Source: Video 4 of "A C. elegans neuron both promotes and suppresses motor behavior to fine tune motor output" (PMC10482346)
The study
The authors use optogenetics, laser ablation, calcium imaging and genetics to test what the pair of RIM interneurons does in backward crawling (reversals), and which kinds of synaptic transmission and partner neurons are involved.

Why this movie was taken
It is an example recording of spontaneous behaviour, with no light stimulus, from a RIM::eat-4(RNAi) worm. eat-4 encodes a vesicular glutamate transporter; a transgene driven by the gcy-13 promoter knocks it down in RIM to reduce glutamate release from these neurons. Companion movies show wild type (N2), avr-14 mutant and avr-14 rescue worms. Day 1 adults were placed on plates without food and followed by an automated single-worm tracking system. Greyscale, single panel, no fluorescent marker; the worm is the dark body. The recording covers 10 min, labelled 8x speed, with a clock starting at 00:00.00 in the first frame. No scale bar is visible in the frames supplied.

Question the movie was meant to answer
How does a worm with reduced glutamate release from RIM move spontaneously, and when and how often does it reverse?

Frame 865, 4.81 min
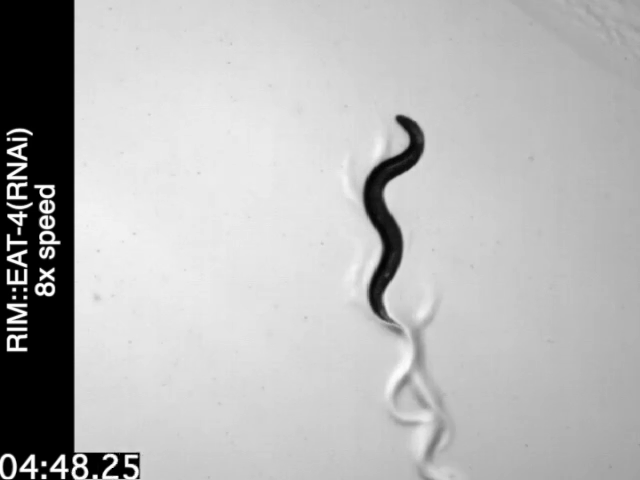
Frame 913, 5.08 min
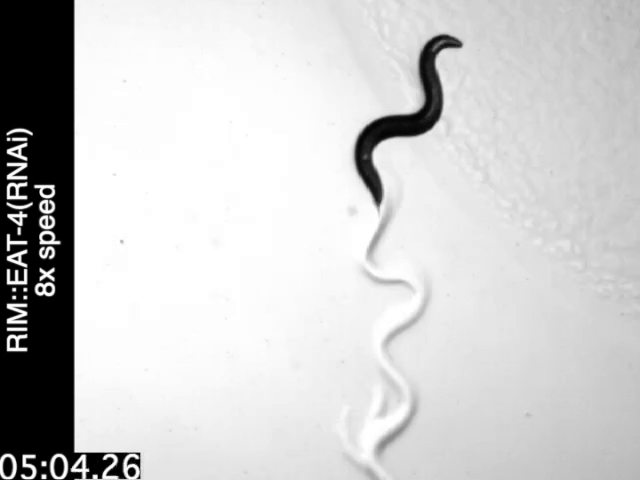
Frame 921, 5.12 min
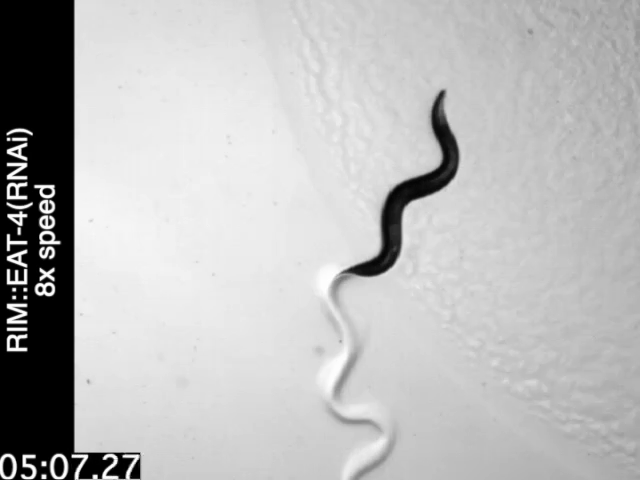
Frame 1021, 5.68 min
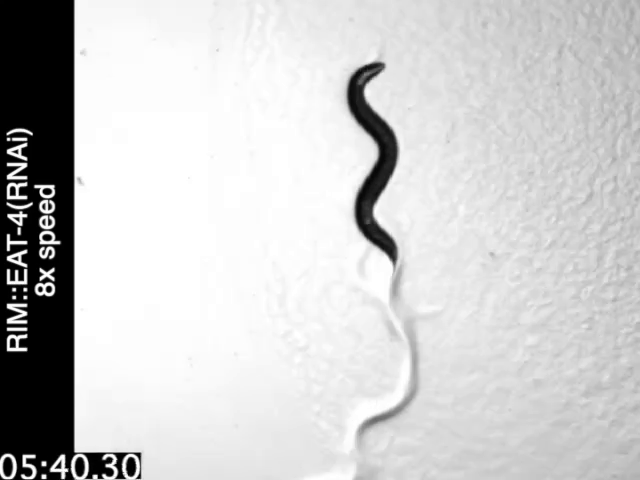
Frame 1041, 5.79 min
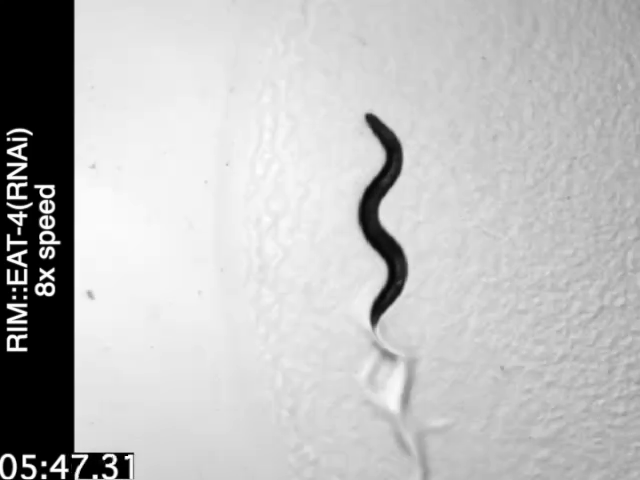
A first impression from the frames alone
Brief backups seem to restart head bending in the opposite phase, leaving braided tracks without changing the heading. Seen: after the run of short backups, the trail is not one sine-shaped groove. Two grooves cross and enclose lozenges (4.57 and 4.81 min), and another closed diamond lies behind the tail at 5.71-6.10 min. The overall heading hardly changes. Two paths that mirror each other between crossing points are what a worm would leave if it backed by a fraction of a wavelength and then pushed forward with its head bent to the other side. Inference: each brief reversal may reset or invert the head oscillator (SMD, RMD and neck muscles, which RIM contacts) while the body keeps its direction. A short reversal would then act as a phase reset that samples the other side of the path, not as a turn. The notes record the loops but do not explain them.

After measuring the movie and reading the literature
Braided worm tracks without inverted head bends
The braided, diamond-shaped tracks left after one worm's short backups are real, but in none of the 16 backups of that stretch did the body wave restart in the opposite phase; the four loops traced frame by frame came from the head taking an offset path or the tail cutting a new groove.

What could not be tested comes first: neither cause nor neurons can be read from this movie, there is one worm per genotype, and I had one frame per second. The wild-type movie gave only 4 well-aligned backups, so no genotype comparison is possible.

A worm on agar presses a groove, so its track records its path. After a run of brief backups this RIM::eat-4(RNAi) worm leaves crossing grooves at about 4.2-4.8 min and a closed diamond at 5.6-6.1 min. Its course changes little, median 11 degrees over 16 backups. That part of the observation holds.

The proposed rule, a restart of head bending in the opposite phase, does not. Comparing old and new paths at matched places, 0 of 16 backups in the claimed window lay within 45 degrees of antiphase and 13 of 16 lay within 45 degrees of the old phase. That window includes body that stayed in the groove, so I repeated the test on the withdrawn head segment: r = 0.71, p = 0.005, 11 of 14 with the same sign, one clearly mirrored. The method does flag inversion where it is visible, at frames 1183-1204.

I traced four loops or forks. Two were head-made: the head retook an offset path, at 721-757 and at the start of the later diamond, 943-973. Two were tail-made: the tail cut a new groove during backing, at 808-811 and 829-838. Across the window the head left its old path in 10 of 16 backups and the tail in 2 of 16, so head scatter is the commoner source. I did not trace every lozenge.

Several results go against a simple retrace. Three of 14 window events changed bend sign. After the 829-838 backup the head began in its old groove but was 34 px off by frame 853. Over the whole movie the withdrawn-segment agreement is not significant (r = 0.30, p = 0.07, n = 36), and in avr-14 it is absent (r = -0.20, n = 13). At the end of backing, head phase averages 131 degrees from onset; rewinding the wave explains most of this (13 of 16 window events within 45 degrees of that prediction, worked by hand) but about 35 degrees remain in short backups. Still, antiphase stays below chance: 8 of 45 here, 5 of 31 in avr-14.

Looped grooves also appear in the wild-type and avr-14 movies, so they are not special to this strain. The source paper counts reversals and head swings; Figs 3 and 5, the text passages and legends I saw do not treat tracks or head phase. The nearest opened paper describes backing as the same body wave run in reverse. I score the inference as not supported.

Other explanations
(a) Fixed half-cycle inversion (about 2%): needs clustering at 180 deg. Found 0/16 in the window, 8/45 in the movie, 6/41 in well-aligned events, 5/31 in avr-14, all below the 25% chance level. Yet by curvature r < -0.5 there are 8/41 well-aligned inverted-looking restarts (no chance rate computed for that cut-off), and 7/22 in avr-14. (b) Head bend rechosen with much scatter at each restart (about 15%): rejected in the window (R 0.74, bend p = 0.005), only weakly in the movie (R 0.30, p about 0.02; bend p = 0.07), not rejected in avr-14 by bend angle (p = 0.51, n = 13). (c) Reset in time, the proposer's own test: onset to first forward frame gives 12/45 near 180 and 14/45 near 0, chance 11; no clustering. Against me, at the end of backing 13/45 are near 180 and 4/45 near 0 (mean 131 deg); rewinding of the wave predicts about 91 deg for the median short backup of 32 px, and observed is 126 deg, so an extra head movement of roughly 35 deg remains unexplained. (d) All lozenges tail-made (about 2%): 2/16 only. (e) Registration artefact (about 1%): grooves stay fixed in the agar across stage moves.

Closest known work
PMC2276863 (opened at passages) is nearest: crawling as one wave phase that runs positive forward and negative backward, with transitions at preferred phases. Same: a backup is the wave run back. Differs: no track or matched-location comparison in the passages read. PMC8560089 (opened at passages): phase response of head bending to brief muscle inhibition, so the oscillator can be reset, but spontaneous reversals are not analysed in the passages read. PMC5780044 (opened at passages): different oscillators for forward and backward; head oscillation persists without premotor interneurons. PMC5030097 and PMC4653917: abstracts only. Left as new: only a descriptive comparison of head paths before and after backups in one worm.

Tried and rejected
Head/tail assignment by tip width failed in several segments; replaced by net direction of travel and the trail. First head-deviation measure was inflated, corrected in a check. The 80-px window is biased to zero for short backups; replaced by the withdrawn segment, some of which are only 16-24 px long. N2: 3/12 near zero, 1/12 near antiphase, median r 0.38, but only 4 well aligned and 2 for bend angle. avr-14: 12/31 near zero; bend angle r = -0.20, 3 mirrored and 4 same-sided. Could not run: full-rate head tracking, more worms, SMD/RMD/RIM calcium. Literature searches gave no direct match.

